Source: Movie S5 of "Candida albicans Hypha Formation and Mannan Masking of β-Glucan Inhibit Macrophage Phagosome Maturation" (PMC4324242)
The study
The authors use live-cell imaging of mouse macrophages taking up the fungus C. albicans to test how fungal viability, shape (yeast or hypha) and cell wall composition affect the phagosome after engulfment.

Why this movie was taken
It is part of the work following two trafficking regulators on individual phagosomes. RAW264.7 mouse macrophages were co-transfected with eGFP-Rab5 (green; Rab5 is a GTPase found on early endosomes) and tRFP-Rab7 (red; Rab7 is a GTPase associated with late endosomes). They were given live cells of the C. albicans Δefg1 mutant (CA79), which does not form filaments. No fungal dye is mentioned for this movie. The frames show one panel with green and red overlaid, and no printed clock or scale bar. Images were taken at 1-min intervals. The caption gives a 32-min period, but the text describes a 6-h movie, so the total duration is unsure. The last usable frame is almost black; the paper does not explain this.

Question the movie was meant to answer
Where do the Rab5 and Rab7 signals appear in the macrophage as it takes up fungal cells, and do they change over time around each phagosome?

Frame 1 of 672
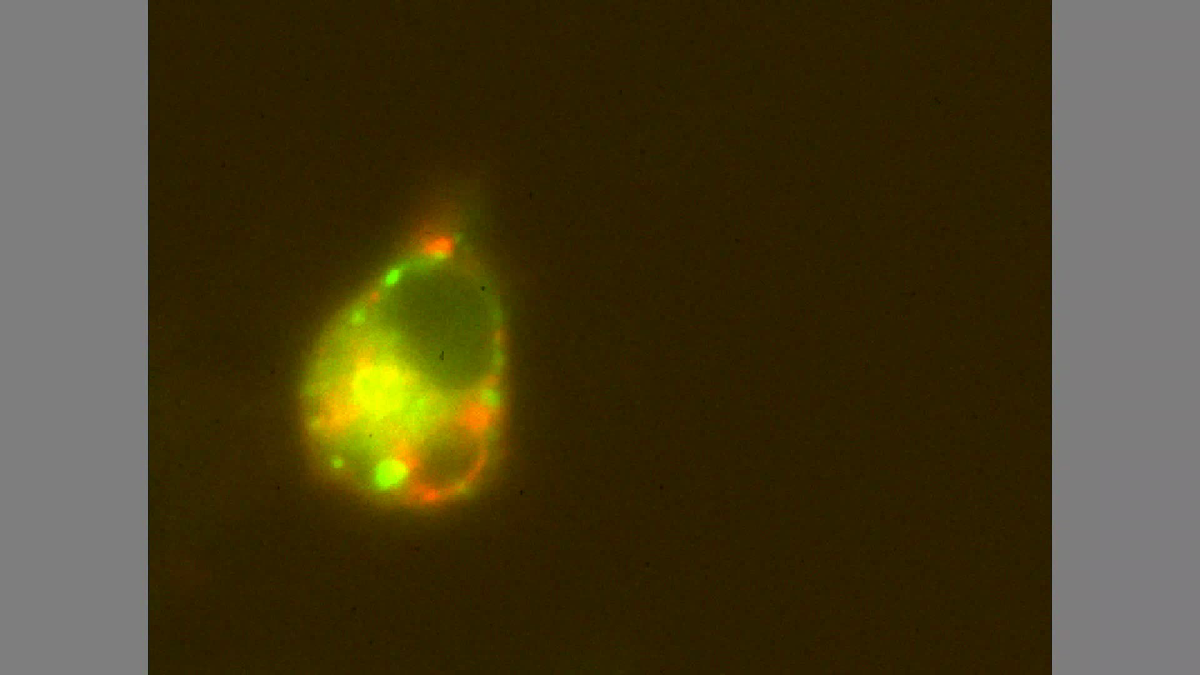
This is a single mouse macrophage sorting its endocytic membranes by identity, the machinery that would process an engulfed *C. albicans* cell. In other phagocytes, a newly sealed phagosome briefly recruits active Rab5, which drives fusion with early endosomes. Rab5 then gives way to Rab7, which brings in late endosomes and lysosomes so that the compartment acidifies and becomes degradative. The Δefg1 fungus is alive but cannot form filaments, so the experiment can ask how this handover runs around a live cell that stays non-filamentous.

The two Rabs already mark largely separate compartments: Rab5 sits on discrete endosomes near the cell edge and on one large body, while Rab7 forms other clusters. Both overlap in a bright central region, which may be crowded endosomes, cytosolic Rab or simply thick cytoplasm, since out-of-focus light contributes here. A small rounded compartment at one end carries a partial Rab7 rim with little Rab5, so it has late character. It may be a phagosome formed before filming, or a large late-endosomal vacuole. The much larger space that excludes both markers has endosomes scattered along its border but no continuous coat; it could be the nucleus or a fungus-filled phagosome. With the yeast unlabelled, uptake cannot yet be confirmed.

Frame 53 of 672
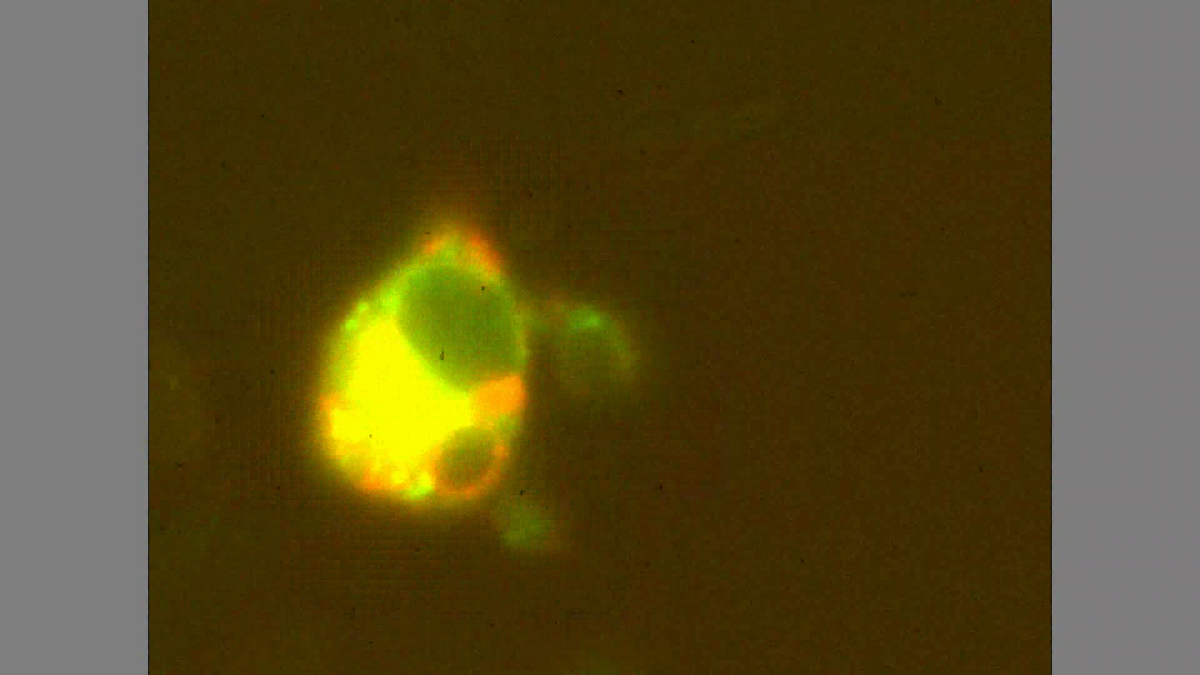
The macrophage appears to be carrying at least one endocytic body through the Rab5-to-Rab7 handover while it extends toward its surroundings. The large Rab5 body beside the small rounded compartment gives way to mixed signal, then to a Rab7-rich body in almost the same place. This fits GTPase conversion on one organelle, although endosomes could have swapped places between frames. The small compartment keeps its Rab7 rim, fainter for a while and then more complete, with no Rab5 coat, so its late identity is stable. The large space stays smooth and uncoated, making the nucleus its likelier identity.

The macrophage now appears joined by a thin bridge to a faint rounded structure carrying Rab5 spots along its outer arc. This may be a protrusion wrapping a yeast, but an overlapping neighbour is possible and internalization is not shown. The background has brightened too, so the saturated central overlap is not evidence of Rab recruitment.

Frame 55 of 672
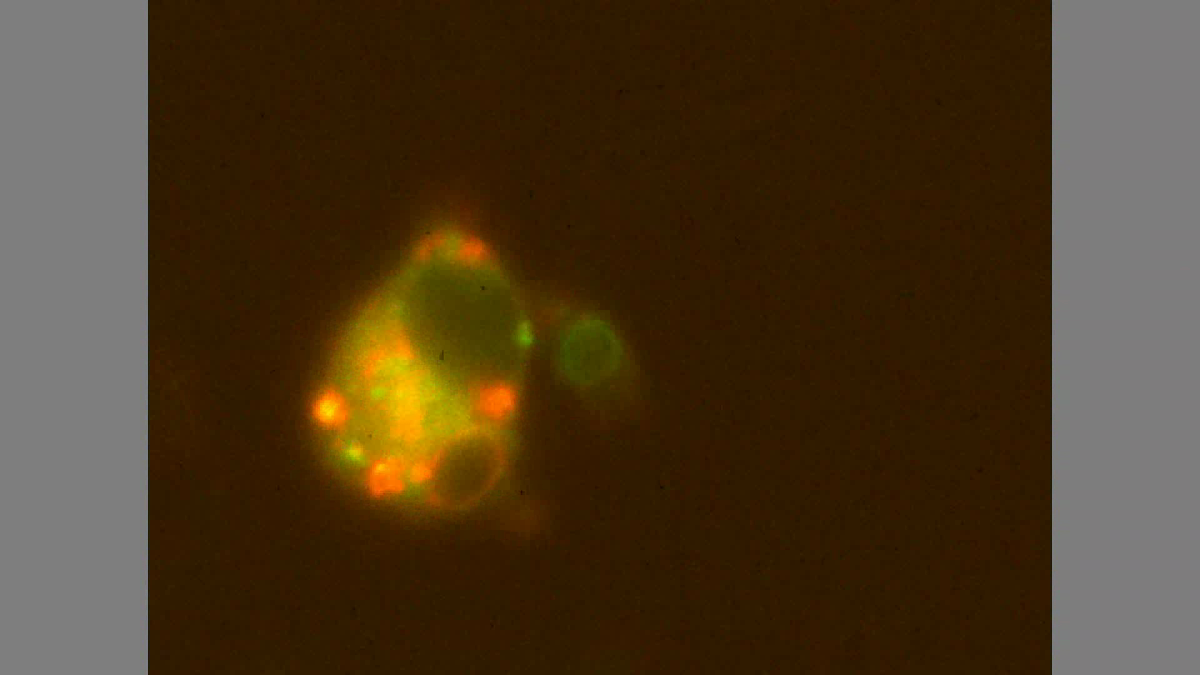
The macrophage has probably enclosed a yeast in its side extension and given the new phagosome an early, Rab5-positive membrane. Where Rab5 spots lay along an outer arc, a thin, nearly continuous Rab5 ring now surrounds a round, yeast-sized body, with no clear Rab7 rim. In other phagocytes, Rab5 coats phagosomes around or soon after sealing, promoting fusion with early endosomes. The ring makes an overlapping neighbour less likely, but a nearly closed cup, thin Rab5-containing cytoplasm around the yeast, or a focus shift could look similar.

The older compartment at the cell's end keeps a thinner Rab7 rim and no Rab5 coat, so one macrophage probably holds an early and a late compartment side by side, each with its own Rab identity. Signal and background fell together, so the dimming is not Rab loss. Rab5 signal fell more than Rab7 signal in both cell and background, so the Rab7-rich look of the whole cell, including the body that seemed to convert, is exaggerated here. The dimming does reveal clustered Rab7 bodies and scattered Rab5 endosomes in the formerly saturated centre.

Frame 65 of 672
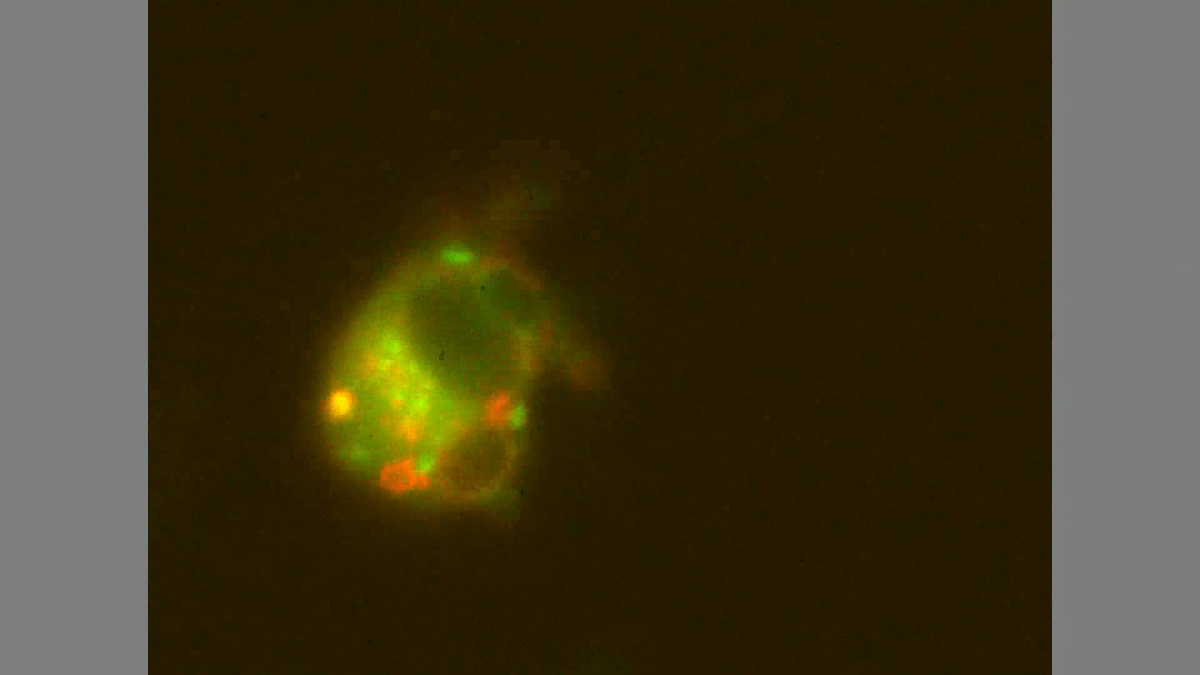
The macrophage has probably drawn its newly enclosed yeast from the side extension into the cell body, and the early Rab5 coat was brief. The Rab5 ring first sharpened and brightened while the cell body dimmed, which supports real recruitment. The extension then swelled into a broad lobe joined to the cell, with a dark compartment at its base and a fainter Rab5 outline farther out. Now the lobe has shrunk to a faint tail, and a rounded compartment lies against the presumed nucleus, without a clear Rab5 ring.

Its outer edge carries patchy Rab7 signal, so Rab7 acquisition may be starting, but nearby late endosomes or thin cytoplasm could look the same. The ringed body was not followed continuously, so this compartment could be a different one, and a focus change could hide residual Rab5.

The older compartment keeps a weak, mostly Rab7 rim. Small Rab5 endosomes lie beside it but form no coat, so it has not reverted to an early identity.

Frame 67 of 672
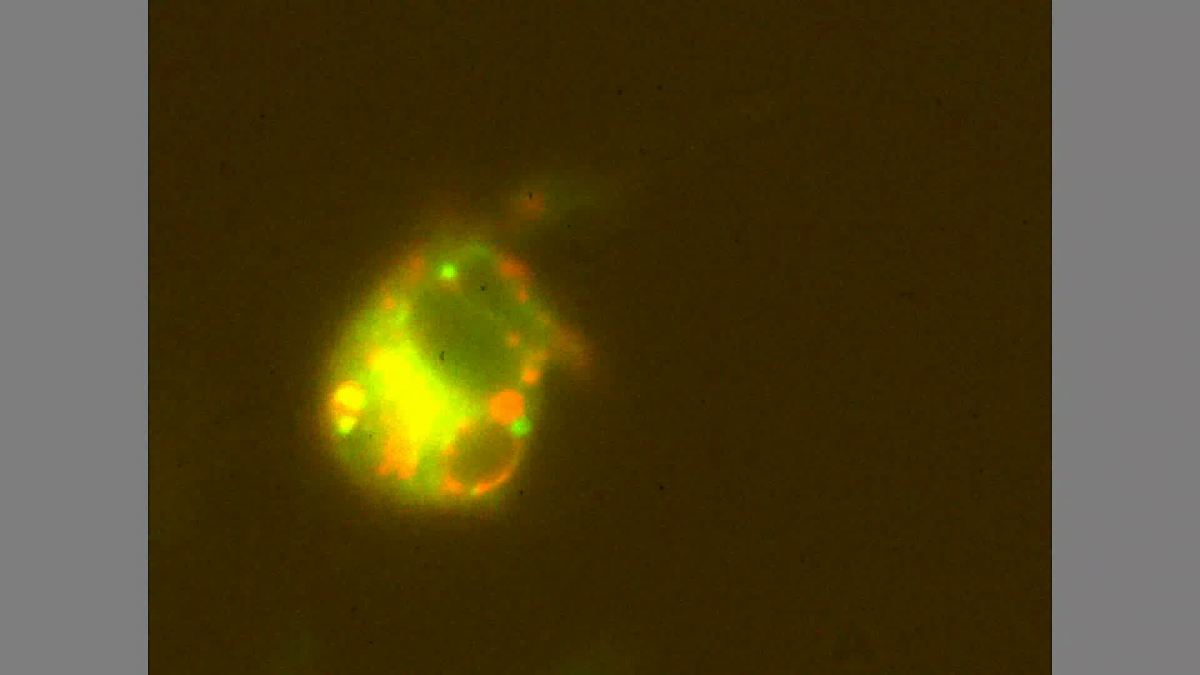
The macrophage keeps its late compartment supplied with Rab7 membrane, while the newer one beside the presumed nucleus still lacks a full coat of either Rab. The older compartment's Rab7 rim is sharper and more continuous, thickest on its outer side, and a large round Rab7 body abuts it. Late endosomes are probably docking and perhaps fusing there, but no merger is visible. Other Rab7 bodies also look crisper and the background has risen, so focus and brightness may explain much of this gain.

Around the newer compartment, the patchy Rab7 signal resolves into separate bodies along its outer edge. This favours late endosomes gathering nearby over a Rab7 coat already in place. Its missing Rab5 ring is more convincing now that Rab5 endosomes beside it are bright.

At the opposite cell margin, the mixed Rab5/Rab7 spot has become a larger body with a Rab7-edged side and a small Rab5-rich neighbour. Early and late endosomes may be meeting there, or one body may be splitting.

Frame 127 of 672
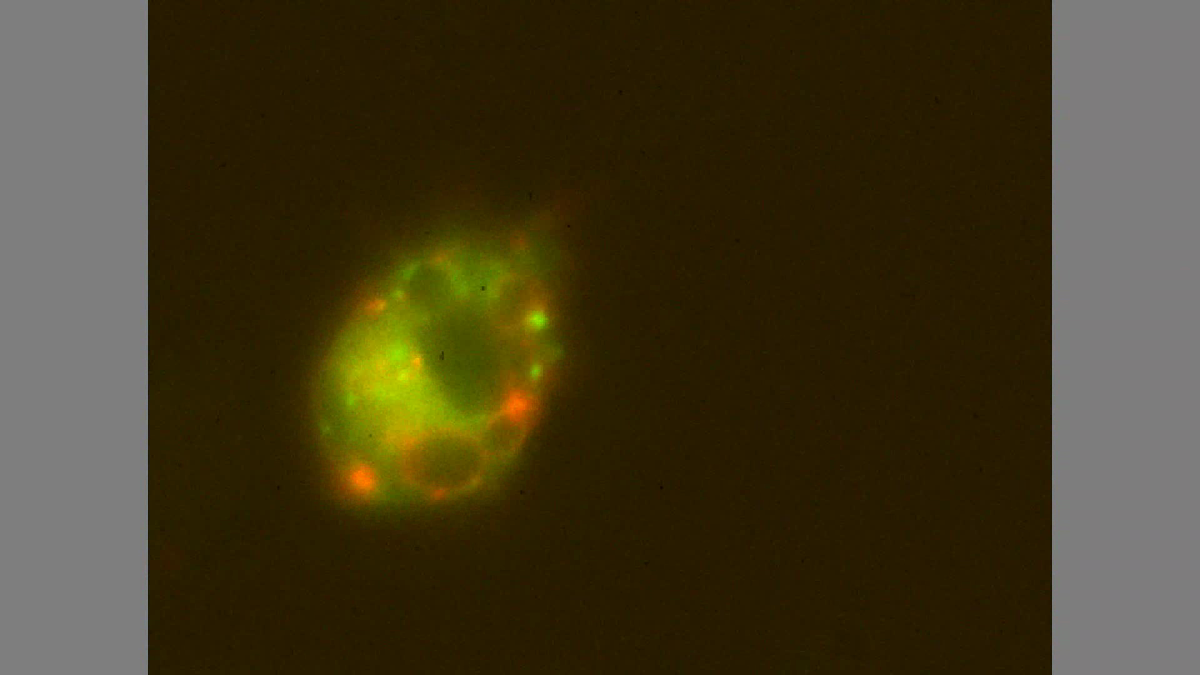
The macrophage takes up a second fungal body and strips the early coat from the new phagosome as it draws it inward. Rab5 endosomes first gather at the cell margin. A bright, closed Rab5 ring then appears on a round body just outside that margin, and Rab5-rich membrane joins it to the cell. One image later, the coat outlines a larger and a smaller body joined at a neck, the shape of a budding yeast, though the fungus itself is unlabelled.

The larger compartment is then pulled against the presumed nucleus and slides along it from image to image, so the small dark compartment there is this same phagosome. Its Rab5 ring fades over about six images. Its rim changes from about 2.6 times as much Rab5 as Rab7 signal to about 1.4 times, while the whole-cell balance stays near 1.1, so dimming does not explain the loss. No distinct Rab7 ring has formed yet.

A Rab7-edged compartment was already present beneath the entry site, so it is a separate, older one. The oldest compartment keeps a thin Rab7 rim, with a smaller Rab7-edged vacuole now beside it. The mixed marginal body, apparently carried toward the cell's end, has become Rab7-rich, which fits conversion.

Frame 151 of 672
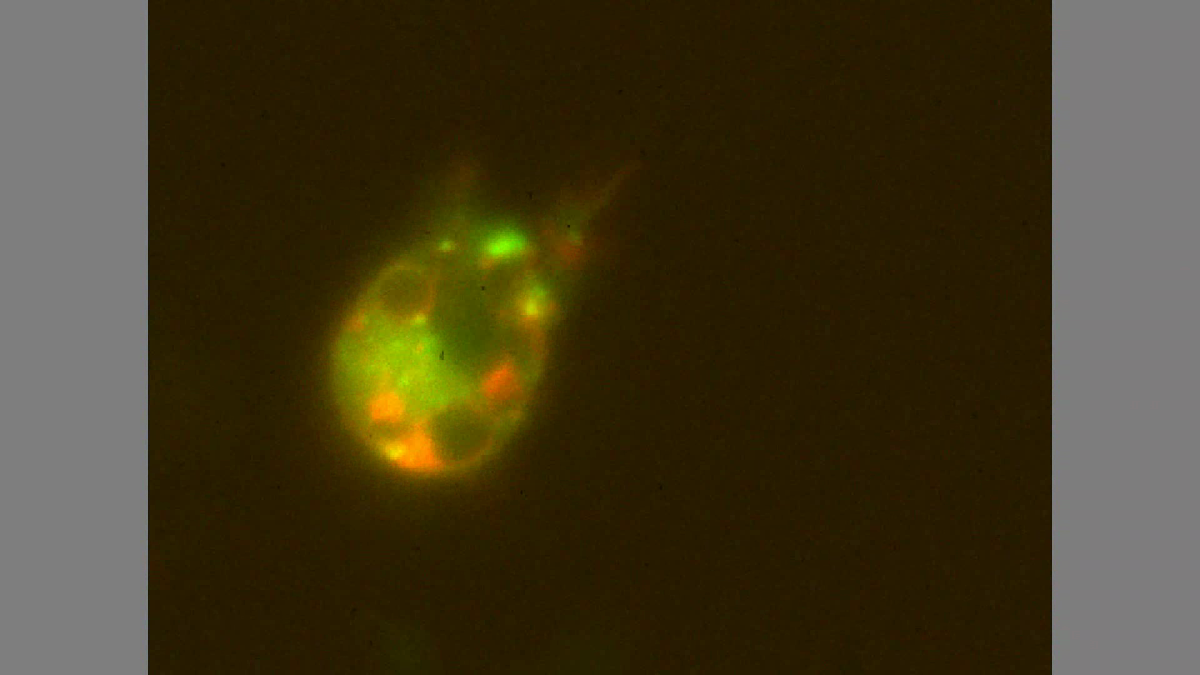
The macrophage completes a Rab5-to-Rab7 handover on its newest phagosome and builds a fresh early-endosomal patch at the margin. The compartment beside the presumed nucleus, which entered with a bright Rab5 ring, has exchanged its faint outline for a thin, nearly complete Rab7-rich rim, blurred midway but clear in the latest views. Rab7 now equals or slightly exceeds Rab5 on this rim, while the balance across the whole cell has not changed. The Rab7 ring emerges well after the Rab5 ring faded, so the two coats follow in sequence rather than overlapping strongly.

At the older compartment, the Rab7-rich body has moved from the cell's end to press against the wall and spread into a wedge, with another Rab7 cluster nearby. It regains some Rab5 signal on the way, so its earlier loss was not a stable conversion; contact with early endosomes is likely. The wedge looks like late endosomes docking, perhaps to deliver membrane and hydrolases, but the compartment's outline stays separate, so fusion is not shown.

At the opposite margin, diffuse Rab5 signal condenses into a bright patch beneath newly extended, thin protrusions. It probably reflects endocytosis or macropinocytosis at an active edge; no ring encloses a yeast there, so a third uptake is not supported.

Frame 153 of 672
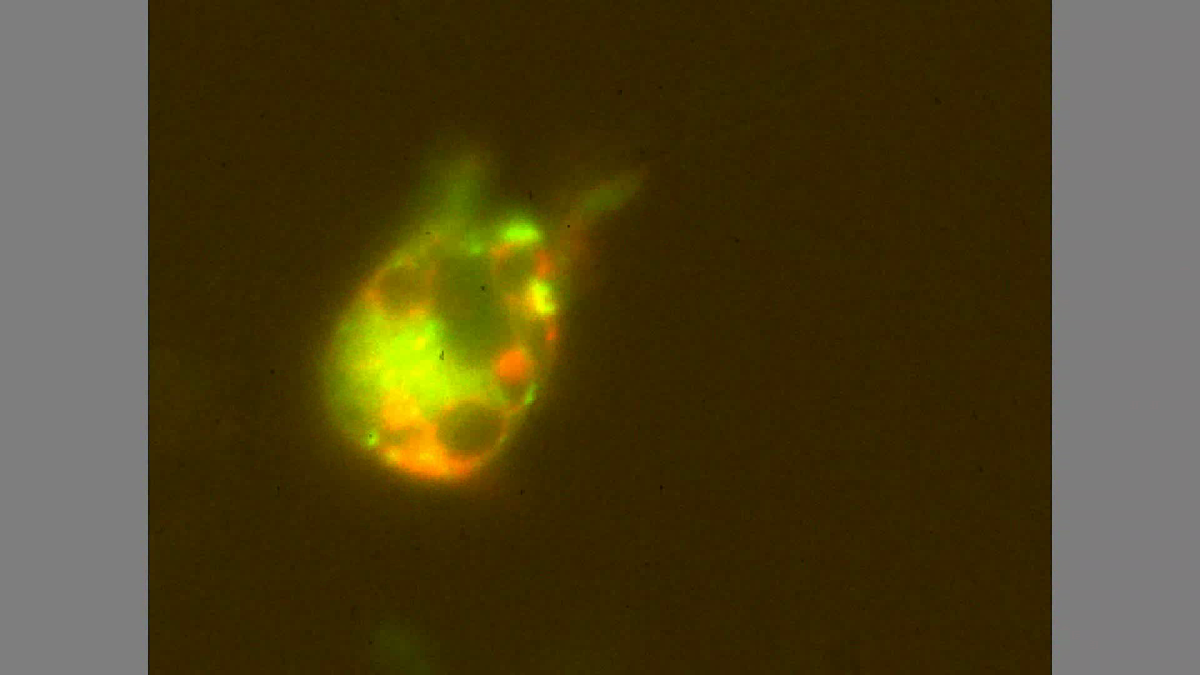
The macrophage keeps several late-type compartments in contact with distinct early and late endosomes, with no Rab identity switch evident. Beneath the marginal Rab5 patch, a rounded compartment now shows a broken Rab7 edge more clearly, while Rab5 stays concentrated on its outer side. It is probably the Rab7-edged compartment that lay beneath the second entry site, since a dark body with a Rab7 edge can be made out there through much of the preceding period. Abutting Rab5 endosomes therefore do not make it an early phagosome.

At the older compartment, the Rab7 wedge now extends as a crescent beneath the wall. This strengthens the case for docking late endosomes, but the compartment's outline is still intact, so merger is unproven. The nearby Rab7 body has rounded up beside a small vacuole carrying a Rab5 spot on its outer edge.

The compartment beside the nucleus keeps a patchier Rab7 rim. Cell and background brightened together, so stronger central signal is not evidence of recruitment. The broader-looking protrusions enclose no visible yeast.

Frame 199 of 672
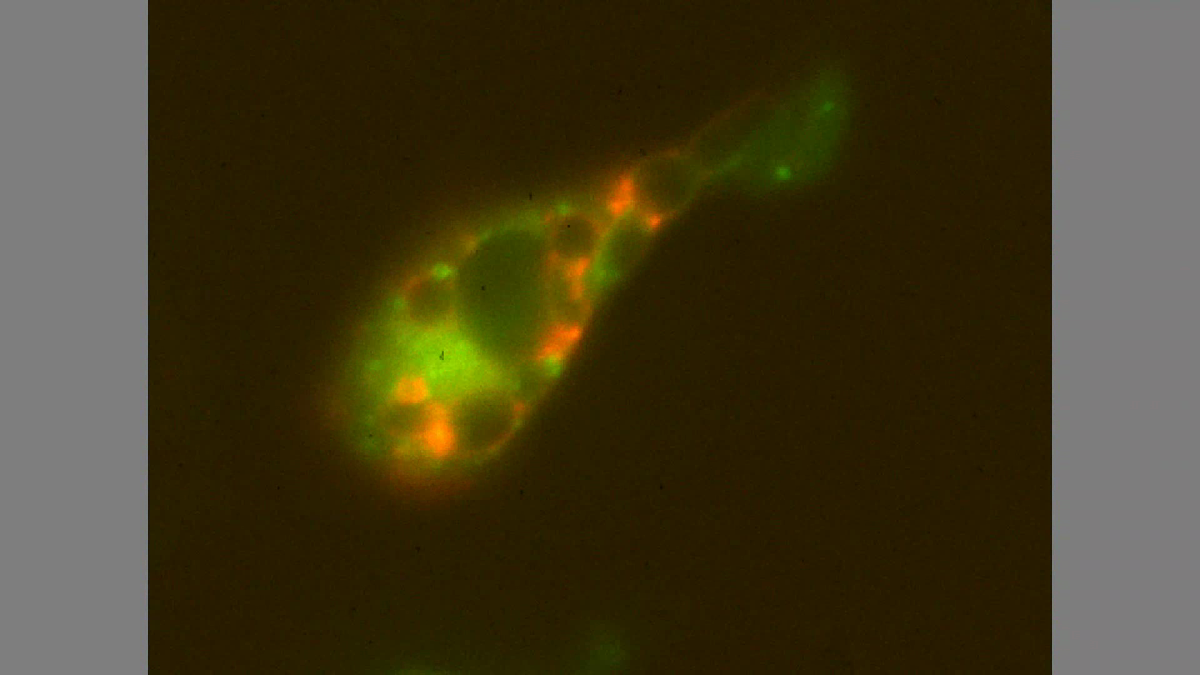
The macrophage engulfs a row of probable yeast cells through its side process and coats them with Rab5 one after another, outward along the row. A bright Rab5 outline with a dense Rab5 wedge at its base forms first around an oval body. A round body beyond it and then an elongated outermost one are coated within a few images, as if the membrane were advancing along an attached chain. The thin process I judged empty was therefore probably the start of a third uptake.

The coats then fade unevenly. The round middle compartment drops to about a third of its peak Rab5 signal and gains a thin Rab7 rim as Rab7 bodies cluster at its inner edge. The outermost, coated last, fades later, leaving Rab5 spots in the broadened tip, while the oval compartment nearest the cell body still has Rab5 around it. Because other Rab5 endosomes stay bright, dimming alone does not explain this. The staggered loss suggests separate phagosomes, but one tight membrane around attached cells remains possible.

The older compartments keep their Rab7 rims, and the Rab7 wedge draws up into a compact body between two of them without visible fusion.

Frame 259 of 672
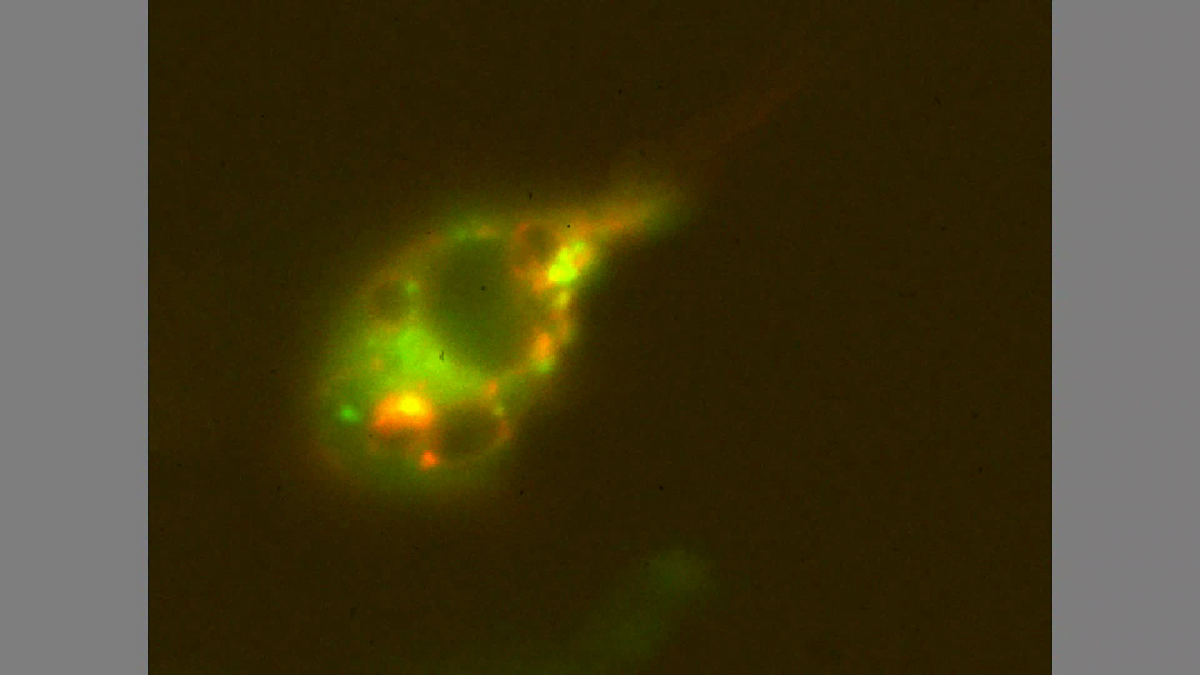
The macrophage withdraws its side process, and the row of compartments there is lost from view. Rab7 bodies first travel outward past the middle compartment, whose Rab7 rim gives way to a thin, partly Rab5-positive outline. Much of its apparent conversion was therefore probably passing late endosomes. The oval neighbour regains a clear Rab5 outline.

The compartments show no progressive shrinkage before they go. The middle one lifts to one side of the process, and then all the outlines blur and vanish within two or three images as the process narrows, shortens and leaves a fine trailing fibre. Shrinking macropinosomes should dwindle more gradually, so yeasts tilted out of focus fit better, although yeasts slipping out of the macrophage or a sudden collapse cannot be excluded. No matching set of compartments appears in the cell body. Rab5 beads line the process base as it shortens, then a Rab5/Rab7 cluster sits there, probably membrane recovered from the process, although brightening exaggerates the overlap.

The large older compartment keeps its thin Rab7-rich rim throughout, with no return of a Rab5 coat.

